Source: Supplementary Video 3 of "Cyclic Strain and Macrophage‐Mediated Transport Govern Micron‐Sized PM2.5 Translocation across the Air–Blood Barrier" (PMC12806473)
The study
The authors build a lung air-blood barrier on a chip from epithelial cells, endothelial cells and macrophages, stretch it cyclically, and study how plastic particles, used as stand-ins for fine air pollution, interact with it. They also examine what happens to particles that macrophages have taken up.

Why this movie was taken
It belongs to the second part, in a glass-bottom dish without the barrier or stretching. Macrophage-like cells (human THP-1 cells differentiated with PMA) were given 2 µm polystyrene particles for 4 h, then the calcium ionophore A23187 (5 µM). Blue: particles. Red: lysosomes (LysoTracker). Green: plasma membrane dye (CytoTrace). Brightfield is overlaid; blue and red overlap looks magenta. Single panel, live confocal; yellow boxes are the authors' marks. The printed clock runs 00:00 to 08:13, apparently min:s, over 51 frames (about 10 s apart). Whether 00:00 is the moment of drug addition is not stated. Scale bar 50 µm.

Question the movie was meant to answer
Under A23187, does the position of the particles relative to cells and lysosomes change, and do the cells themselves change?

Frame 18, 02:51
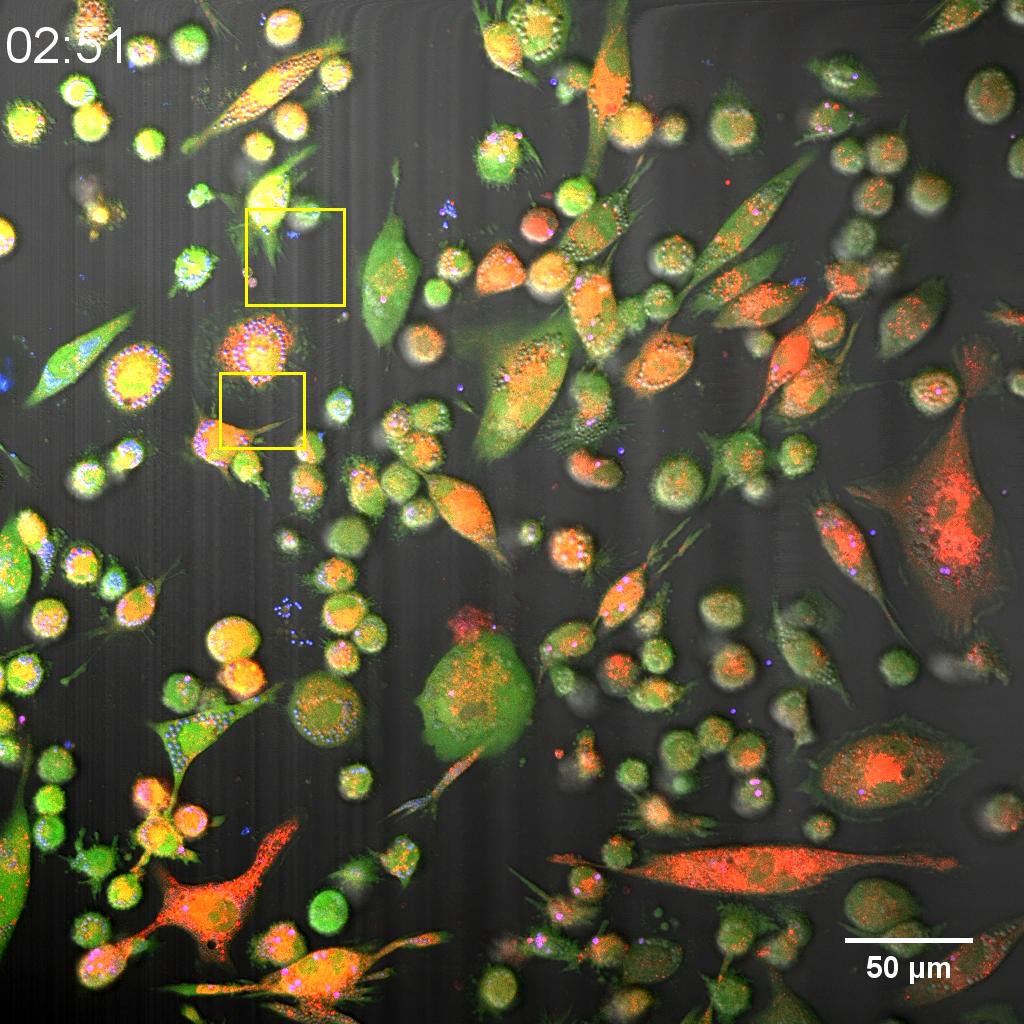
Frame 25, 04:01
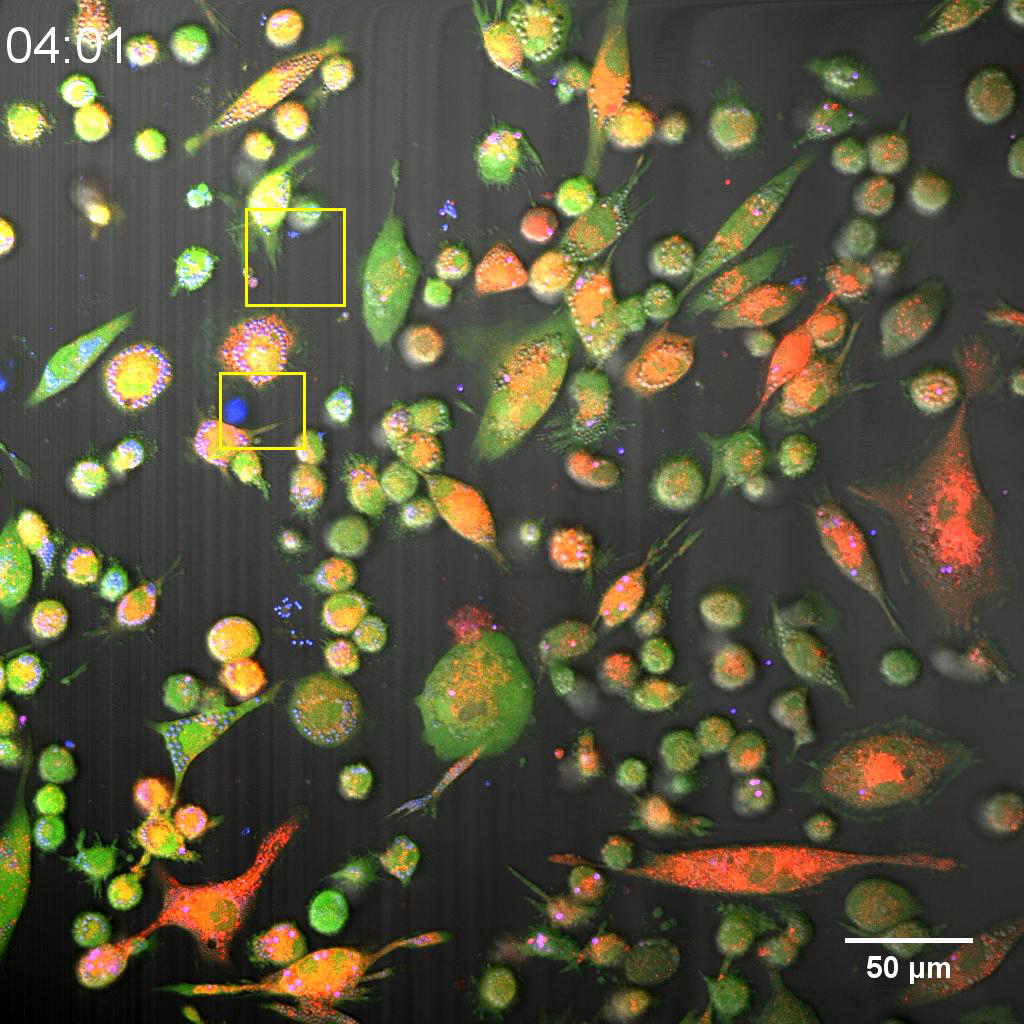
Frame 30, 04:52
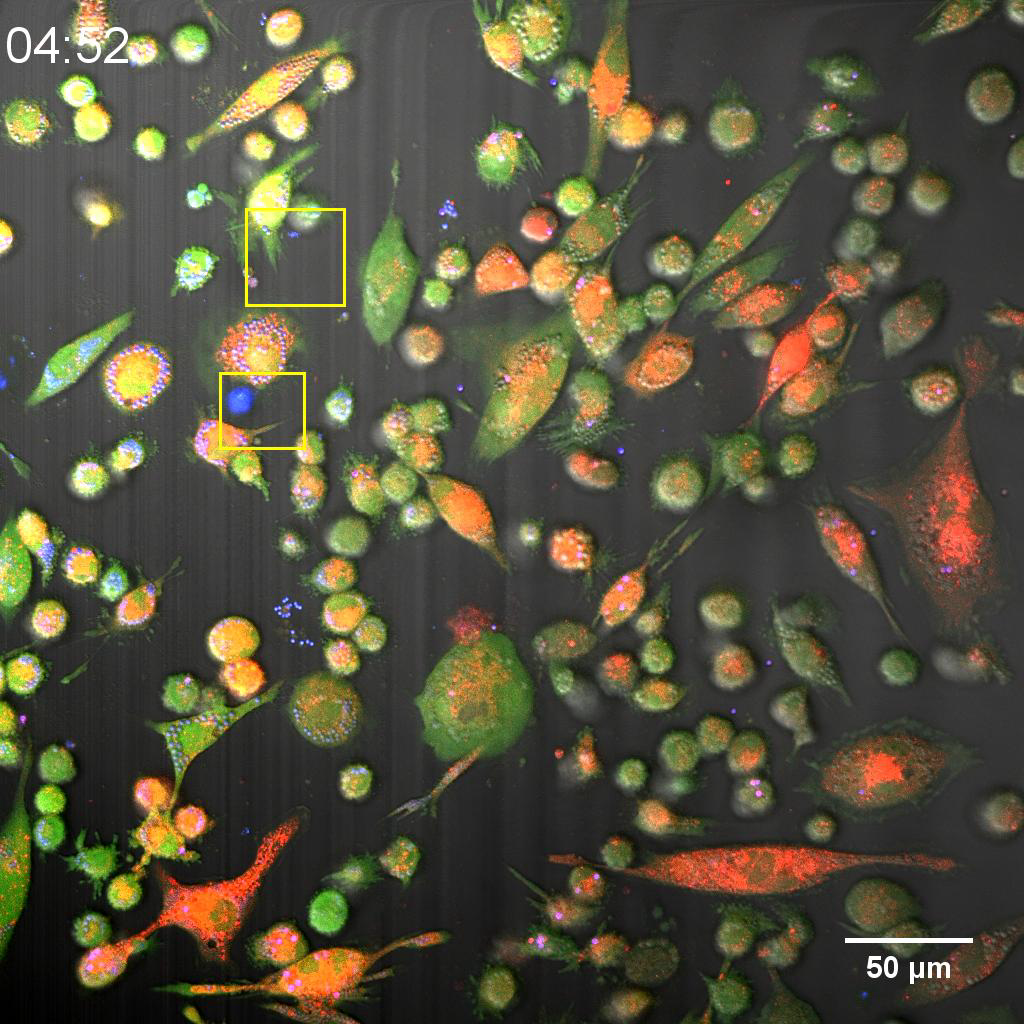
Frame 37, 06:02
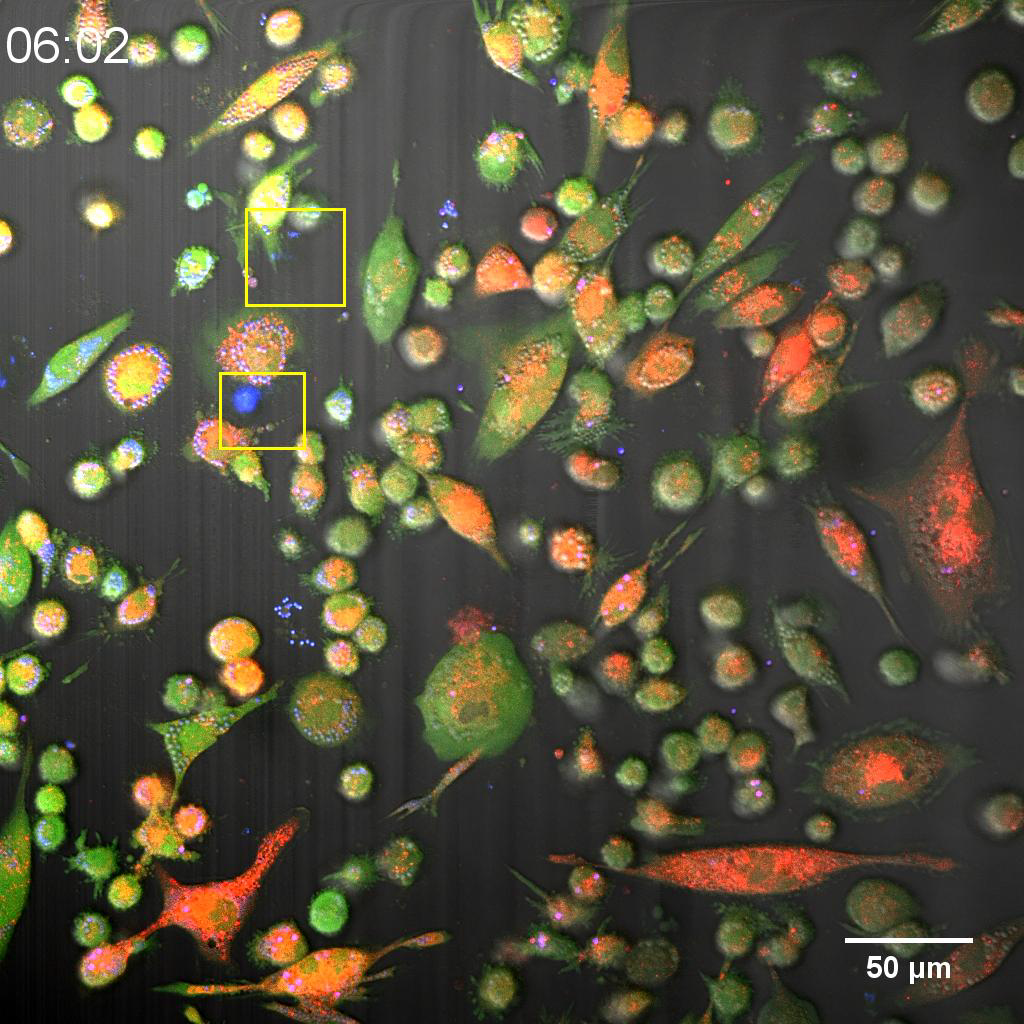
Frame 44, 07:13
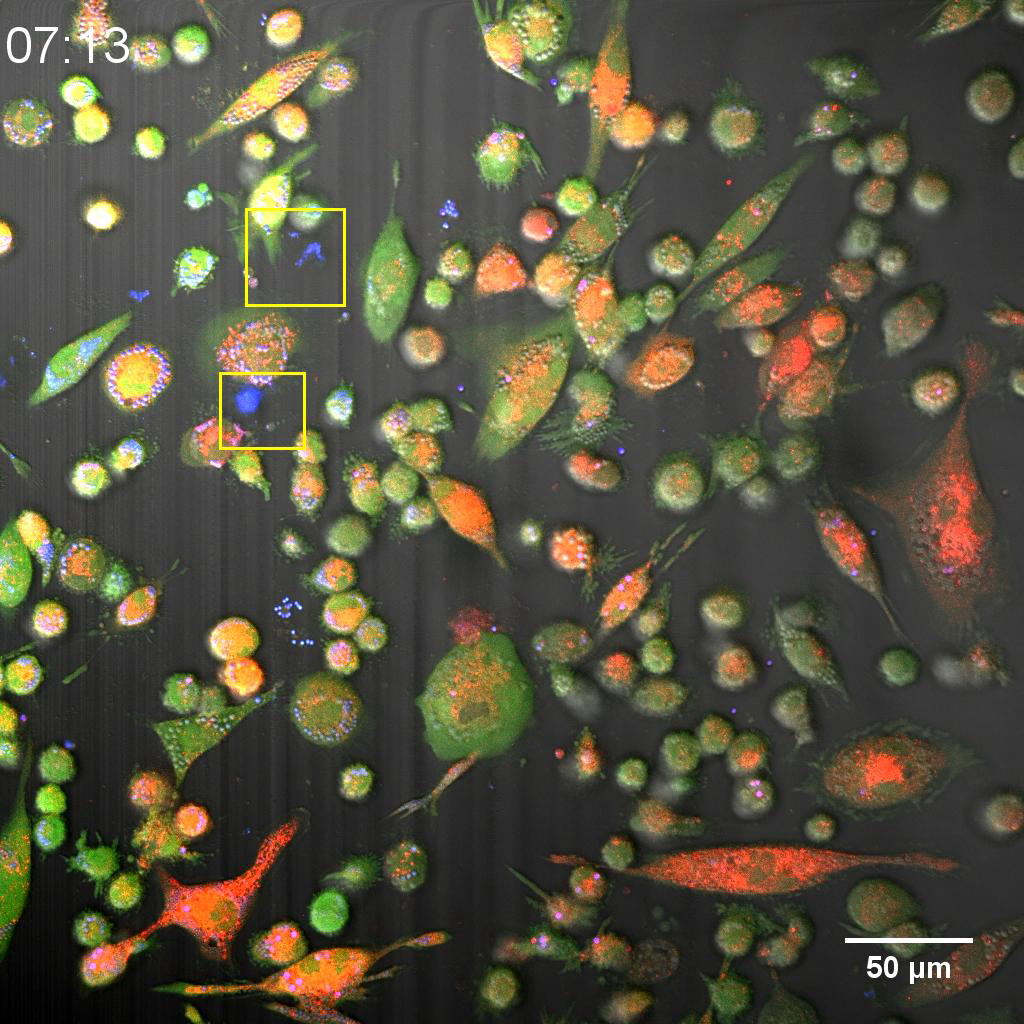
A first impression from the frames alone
Both cells beside the newly arrived particle body deteriorate almost together, about two minutes after it appears. Seen: the dense body appears at 03:31 without detectable LysoTracker. The upper neighbour grows a skirt from 04:41 and fades from about 05:20; the lower one fades from about 05:32. Elsewhere failure looks scattered, so near-synchrony in this pair stands out. Inference: contact with a large aggregate, an injury signal such as ATP from one cell to the other, or earlier release of the aggregate by a cell already in trouble could link them. Coincidence between two heavily loaded cells is a serious alternative.

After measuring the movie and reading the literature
Two macrophages fail together, probably by chance
Two bead-filled macrophages on either side of a newly arrived blue body do break down within about 12 seconds of each other, but 14 of 117 cells fail late in the same movie, 3 of the 5 cells nearest the body survive, and timing this close between neighbours is expected by chance, although a local effect cannot be ruled out.

Not testable here: cause. There is no vehicle movie, death dye, z-stack or time of drug addition. What follows is one pair in one movie.

Seen: a dense blue body enters the plane between two bead-laden macrophages at 03:31, reaches about 11 µm across and drifts about 9 µm towards the upper cell. It has no red excess, and neither neighbour loses blue as it appears, so release by either was not seen in plane. The upper cell spreads a green skirt from 04:01-04:31 and loses core green from about 05:20. The lower cell's spur breaks up at about 05:30, its core fades from 05:52 and a pale bubble forms. Both lose about 22% of green relative to 27 local cells, with midpoints 12 s apart. These are changes of shape as well as brightness. The observation holds, with corrected onsets.

The link is not supported. Failure elsewhere is not scattered in time: 14 of 117 cells fail late, 12 of them at frames 33-47. Given the 7 failing pairs under 40 µm, at least one this synchronous appears in 66% of shuffles. Of the 5 cells within 40 µm of the body, 3 survive, one touching the dying lower cell. In Video 4, 3 of the 4 cells followed beside a similar body keep their green; 1 of 4 fails, against 41 of 123 in the field. Video 4 shows no excess of synchronous neighbours.

Evidence the other way: the two cells nearest the body are the two that fail (P = 0.013, but the site was picked for this). Automatic segmentation of Video 3 gives 4 of 9 close pairs synchronous against 0.7 expected; one is this pair, and three lie in a single touching cluster without a body. By hand, without this pair, the 3 pairs under 30 µm are closer in time than shuffles (p = 0.039), but not at 40 or 50 µm. The failing Video 4 cell does lie beside its body. Heavy bead load does not explain the pair: 3 of 21 loaded cells fail against 11 of 96 others. A weak local effect therefore remains open.

The simplest account, inferred, is shared exposure to A23187, which the paper says causes blebbing death in loaded cells (Fig. 5C), with this pair a coincidence. Known spreading deaths need contact or move at 5.5 µm/min, a poor fit for 39 µm in 12-100 s. Neighbour timing is absent from the text, Fig. 5 and supplement. The legend's release 'with its associated lysosome' is not supported for the lower-box body, whose composition is unsettled.

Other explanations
(a) The body injures both cells: about 8%. For: right order; the two nearest cells fail (P = 0.013, post hoc). Against: 3 of 5 cells within 40 µm survive; 3 of 4 beside the Video 4 body survive; no uptake seen.
(b) One dying cell harms the next (ATP, calcium, lipid peroxides): about 14%. For: upper leaks first; excess of synchronous close pairs in Video 3 by automatic segmentation and at under 30 µm by hand. Against: a cell touching the lower one survives; 0-2 synchronous close pairs in Video 4, no excess; shared local exposure would look the same.
(c) One of the pair released the body earlier: about 3%. Against: blue in both cells rises. Out-of-plane release cannot be excluded.
(d) Optical effect only (focus, bleaching): about 3%. Against: skirt, spur break-up and bubble are shape changes, and the loss survives local ratio.
(e) Shared heavy bead load as the link: not supported, 3 of 21 vs 11 of 96.
Identity of the body is undecided: particle clump, blurred mass or drug precipitate (A23187 blue fluorescence is from memory; a check found no source).

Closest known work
Nearest: PMC12806473 (source, opened): ionophore-induced blebbing and death of loaded macrophages in the same experiment. Left as new: only the timing of this one pair, which does not exceed chance.
PMC5319838 (opened in passages): macrophages killed after taking up large bacterial aggregates, and serial killing; same logic of aggregate and neighbour death, but a live pathogen, uptake, and hours.
PMC11947162 (opened in passages): ferroptosis spreading to adjoining cells; needs contact, other cell type and trigger.
PMC11639682 (opened in passages): ferroptotic waves at 5.5 µm/min; 39 µm would take about 7 min, not 12-100 s.
PMC10213243 (opened in passages): more internalised polystyrene, more altered macrophages; no death timing.
PMC5487341 (opened in passages): A23187 caused calcein loss in heart cells with no sign of death up to 60 min; dye loss alone is not death.
PMC9987993 (abstract only): review of sensing neighbouring lytic death.

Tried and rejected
First body threshold used a misplaced crop; redone in a check. Whole-cell ellipses too blunt; replaced by core discs and local ratios. Mantel test on 14 failures r = 0.12, p = 0.13; both-nearest-neighbours-failing 2 vs 1.6 expected, p = 0.47; bead load median 0.054 (failing) vs 0.028, p = 0.12. My earlier idea that heavy load links the pair was dropped after 3 of 21 vs 11 of 96. Fitted 'failures' at about frames 5-19 in the hand-placed set were left out of the late set as mostly focus/bleach dips; one of them, (562,640) near frame 19, looks like a real early fading. Some gradual failures seen by eye, e.g. (808,385), (143,47), are not in the 14. Blue-body detector was useless in Video 4 (flags bead-filled cells), so one body was followed there by eye; it changes shape and shifts, and its pixel count in the fixed window falls to zero at frames 38-44. Not runnable: DMSO control, apyrase, z-stack, death dye.

